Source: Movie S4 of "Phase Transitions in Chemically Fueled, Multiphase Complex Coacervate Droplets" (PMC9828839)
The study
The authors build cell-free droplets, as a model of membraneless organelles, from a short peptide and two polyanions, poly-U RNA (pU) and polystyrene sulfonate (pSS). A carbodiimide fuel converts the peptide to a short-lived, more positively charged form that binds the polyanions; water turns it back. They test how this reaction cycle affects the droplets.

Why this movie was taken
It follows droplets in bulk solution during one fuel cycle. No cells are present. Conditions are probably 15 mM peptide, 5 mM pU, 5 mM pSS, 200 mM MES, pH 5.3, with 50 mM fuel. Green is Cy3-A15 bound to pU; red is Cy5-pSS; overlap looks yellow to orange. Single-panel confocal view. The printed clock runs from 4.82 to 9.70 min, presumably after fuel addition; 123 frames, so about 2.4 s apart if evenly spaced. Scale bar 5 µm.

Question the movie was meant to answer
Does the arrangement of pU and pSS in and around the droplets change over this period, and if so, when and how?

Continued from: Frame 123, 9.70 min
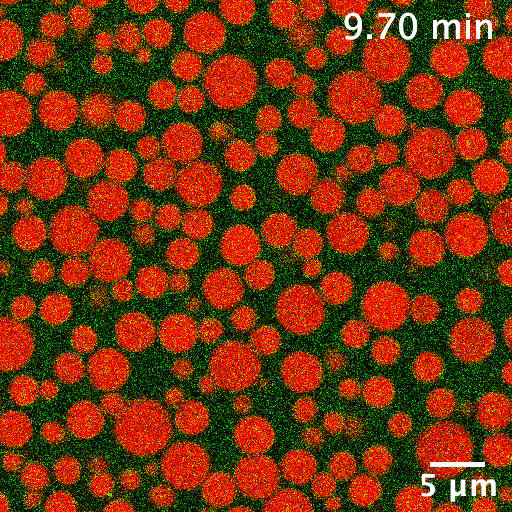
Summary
Carbodiimide converts the peptide to a short-lived, more cationic form that bridges pU and pSS into liquid droplets, while hydrolysis keeps reversing this. At 4.82 min the polyanions are already demixed, with pSS-rich cores inside pU-rich shells. Until about 8 min the droplets mainly coarsen. pU shells join within seconds, whereas pSS cores join after variable delays and then take roughly 10-20 s or more to round up, probably slowed by viscosity and trapped pU-rich liquid. Many droplets also settle into view, and the focal plane shifts at 6.02 and 7.98 min, so new or vanishing droplets need not be forming or dissolving.

pU rims dim slightly from about 7.2 min, then thin unevenly after 8 min. By 8.4-8.6 min some swell into hollow caps or fade, by 8.86 min about half of the large droplets are bare, and by 9.1-9.4 min nearly all pU has spread into solution. The pSS droplets keep their size to 9.70 min and touch without visible fusion. Falling activated peptide probably drives this sequence, releasing pU first because it binds peptide more weakly, but neither peptide level nor affinity was measured here.

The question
Yes, the arrangement changes. The movie answers when and how clearly, but the cause only partly. Frames at 4.82 and 7.10 min show the same pSS-core, pU-shell order despite coarsening. The 8.62 min frame shows crescents, hollow caps and fading shells beside bare droplets. The 9.70 min frame shows bare pSS droplets in pU-containing solution. Shell loss with rising signal outside, already before the interruption, supports release rather than bleaching alone. Solution brightness is not comparable across 8.9 min, where the signal cuts out and returns 30-45% brighter. The core dimming at 5.42 min was probably Cy5 bleaching, and the field jump near 5.5 min prevents following all droplets throughout. How the layers first formed and how pSS dissolves lie outside the movie.

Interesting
1. *Hollow pU caps.* Some shells dim inside before their rims break, suggesting that water enters or pU leaves faster than the phase can shrink. Vacuoles during deactivation are known from peptide-pU droplets [PMC7560875]. I am fairly sure of the sequence, less of the mechanism. Z-stacks with a neutral solution dye, at different hydrolysis rates, would test it.

2. *Joined cores round up without mixing, and bare droplets do not join.* One core formed from a bright and a Cy5-bleached parent rounds within tens of seconds but keeps a dimmer half until at least 9.18 min, about 1.7 min after joining. Slow chain exchange in the pSS phase would explain this, and a stiff phase, charged surfaces or a residual pU film could keep bare droplets apart. This rests on one core, and shelled neighbours sometimes failed to fuse too. FRAP, optical-tweezer fusion and zeta potential before and after shell loss could separate these.

3. *Large droplets lose pU first.* At 9.10 min about 95% of droplets with cores over 3.5 µm are bare, against a third or fewer of smaller ones, whereas peptide-pU droplets alone decayed at a time independent of volume [PMC9400878]. Shell thickness, fusion history or local peptide supply could explain this. I am fairly sure of the trend in this plane. Tracking single droplets in three dimensions, with directly labelled pU to rule out Cy3-A15 unbinding, would test it.

